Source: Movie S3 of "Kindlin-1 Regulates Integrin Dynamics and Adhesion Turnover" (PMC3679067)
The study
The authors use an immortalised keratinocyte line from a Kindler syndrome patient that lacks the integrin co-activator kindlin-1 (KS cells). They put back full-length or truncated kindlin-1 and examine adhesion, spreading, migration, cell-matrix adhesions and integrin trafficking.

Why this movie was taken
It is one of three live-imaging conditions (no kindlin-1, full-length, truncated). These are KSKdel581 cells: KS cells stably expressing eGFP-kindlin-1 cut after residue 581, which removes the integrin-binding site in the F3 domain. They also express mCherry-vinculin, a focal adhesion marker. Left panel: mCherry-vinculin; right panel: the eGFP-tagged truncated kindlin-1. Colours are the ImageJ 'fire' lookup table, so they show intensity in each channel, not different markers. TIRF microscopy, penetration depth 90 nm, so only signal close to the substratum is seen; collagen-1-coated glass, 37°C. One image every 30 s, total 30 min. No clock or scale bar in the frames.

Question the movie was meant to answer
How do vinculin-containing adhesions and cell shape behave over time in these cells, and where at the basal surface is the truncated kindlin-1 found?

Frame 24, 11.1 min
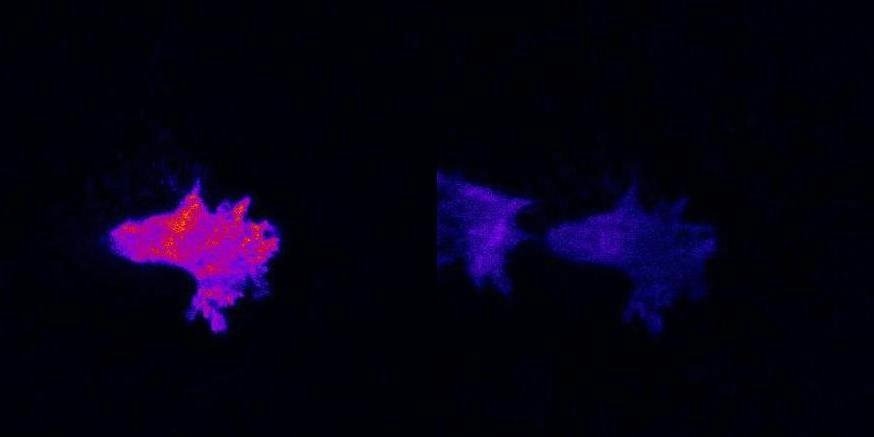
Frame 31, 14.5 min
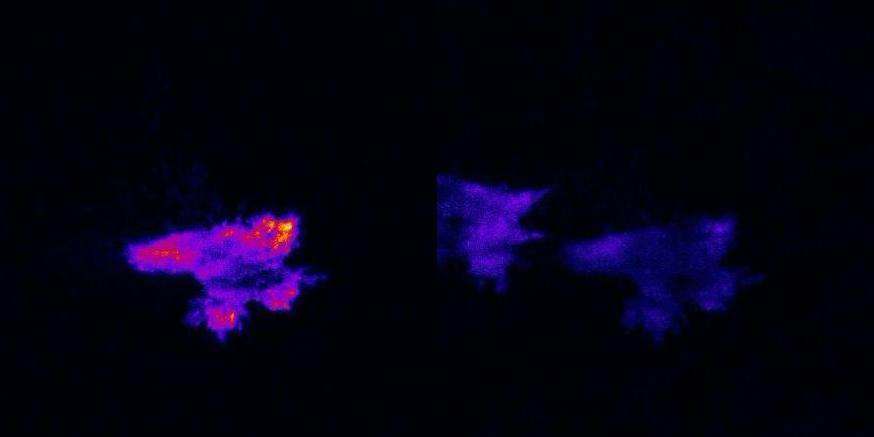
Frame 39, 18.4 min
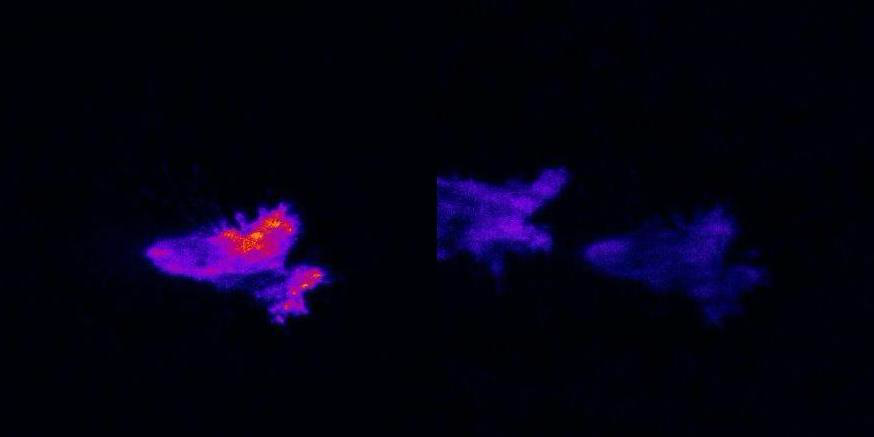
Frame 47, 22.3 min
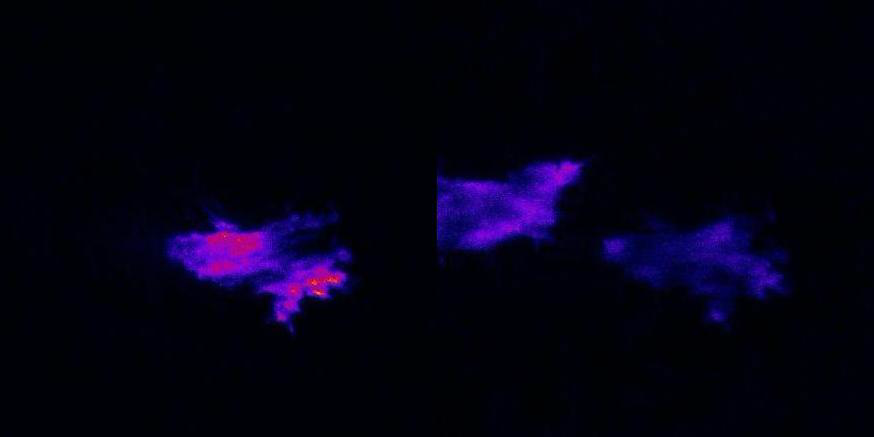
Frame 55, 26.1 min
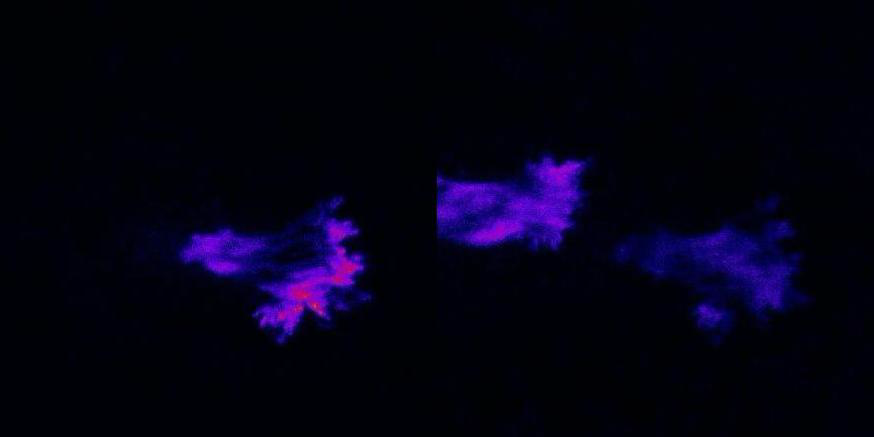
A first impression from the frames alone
A broad vinculin zone travels rearward over the collagen while the cell moves forward. Frames: the strongest vinculin sits at the upper lobe's tip at 14.5-15.0 min, becomes a broad band behind the flank at 16.9-18.4 min, a notched patch in the body at 19.4-21.3 min, and a body island by 22-24 min. The zone's back edge moves toward the rear by a large part of the cell length while the rear tip creeps forward, so it goes backward relative to the glass, not only relative to the cell. Knowledge: an anchored adhesion should stay fixed on the substrate. Inference: vinculin may be handed rearward through successive small adhesions, carried by retrograde actin flow with a slipping clutch, or redistributed as a slow recruitment wave. A slipping clutch would fit cells with weak integrin co-activation. Truncated kindlin does not travel with it, which argues against a simple moving zone of close membrane.

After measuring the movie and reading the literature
Vinculin zone shifts rearward by relay, not sliding
In one event in one moving skin cell, the brightest patch of the adhesion protein vinculin shifts from a front lobe back into the cell body over about ten minutes, but the small spots inside it that could be followed stayed put on the glass, so the patch shifts by fading in front and brightening behind.

This is one event in one cell. The decisive tests for its cause, imaging actin and membrane beside vinculin, cannot be run on these data.

The first reader is right about what the eye sees. The strongest vinculin begins at the tip of the upper front lobe and ends as an island in the body, while the cell moves the other way. After decoding the colour table, the bright zone shifts 4-6.5 µm rearward at four of six brightness thresholds. At the two lowest it merges with the body and the shift disappears, so the distance is approximate.

The proposed mechanism needs narrowing. The vinculin spots that can be followed are not carried back. Seven of seven clusters lasting at least six frames moved five pixels or less, none of them rearward with the zone. Fine texture inside the zone matches itself best at zero displacement; the same test detects injected motion, with underestimated speed, and a really moving edge. It is not a fixed illumination pattern, because the interior texture is absent twenty frames earlier. One spot drifts about one micrometre late, as it fades, so late sliding is not wholly excluded.

What is seen is a relay. Vinculin peaks at the tip near frame 32, in the band and body near 40, at the flank near 42 and in the rear body near 50. Fading is ordered from tip to rear, but the rise is almost simultaneous over about 4 µm. That speaks against a clean wave.

The kindlin channel, a rough reference for contact and volume, rises 1.5-1.7 fold in the mid-body with vinculin, so thicker or closer cytoplasm probably contributes. This weakens the reader's statement that kindlin takes no part. At the tip, however, vinculin drops to a third while kindlin is unchanged, and at the rear-body step vinculin rises while kindlin falls. Contact alone cannot explain the shift.

The other movies do not repeat it: no track in S1 at any of six thresholds, and one in S2 at the lowest threshold only. With one cell each, no role for kindlin-1 can be claimed.

The source paper reports rapid vinculin turnover here, and Figure 5C shows the start and end of the shift without comment. The nearest known result I opened is adhesive F-actin waves, with similar speed and lifetime and stationary integrin. This could be one, but ordinary sequential turnover is the safer reading. What is left as new is one undescribed rearward sequence; interest is low to modest.

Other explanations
1. Sliding or slipping clutch (about 5%). For: weakened integrin activation can give sliding (PMC8007706); late flank drift. Against: 0 of 7 clusters move rearward and zero-shift texture. Actin flow itself was not imaged, so flow without vinculin being carried is not excluded.
2. Propagating recruitment wave such as an adhesive F-actin wave (about 12%). For: graded peaks, about 1 µm/min, about 6 min half-width, stationary texture, near 1.61±1.06 µm/min and 7 min in U2OS. Against: near-simultaneous rise over about 4 µm, one event, no actin channel.
3. Close-membrane or thickness zone alone (about 6%). For: mid-body co-rise; a kindlin blob also shifts rearward at 2 of 6 thresholds (-21 px f13-46, -35 px f43-54). But the first shifts before f19 and then sits at the rear tip (x 166-178) through the event, and the other kindlin blob stays at x 267-278 over f27-45. Against: vinculin and kindlin diverge at tip and rear body. The diffuse truncated kindlin is only a rough reference, not a membrane marker.
4. Bleaching, display, drift or fringes (<2%): checks.

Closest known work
PMC3206032 (nearest; opened in passages): adhesive F-actin waves in U2OS and other cells; vinculin recruited; 1.61±1.06 µm/min, average lifetime 7 min, integrin speckles stationary. Same: moving zone over stationary constituents, similar speed and duration. Differs: actin and integrin imaged there, waves independent of the cell edge; here one vinculin-only zone starting at a lobe of a kindlin-1-deficient keratinocyte.
PMC3679067 (source, opened): same cell, rapid vinculin turnover, order not described.
PMC8007706 (opened in passages): signalling-defective β3 integrin gives rapid inward sliding; differs, clusters here are fixed.
PMC11217342 (abstract only): KANK1-triggered centripetal sliding and disassembly; differs, no sliding here.
Left as new: only this single episode's rearward order.

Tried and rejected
Sliding: three independent tracking tests gave no net rearward motion in f34-47, with motion controls that worked. Fringe artefact: tested by comparing distant frames, rejected for the interior box. Proximity alone: explains the mid-body rise in part only. Bleaching: order unchanged after normalisation. Blob search in a check was empty for all movies because of a linking bug; redone in checks. My earlier wording that opposed S2 cases were only small or sideways is corrected: one S2 track goes -39 px at the lowest threshold. One other S3 vinculin track (f12-25, -35 px) appears at the lowest threshold only. Rank analysis: two components hold 98%, not decisive between standing and moving patterns.

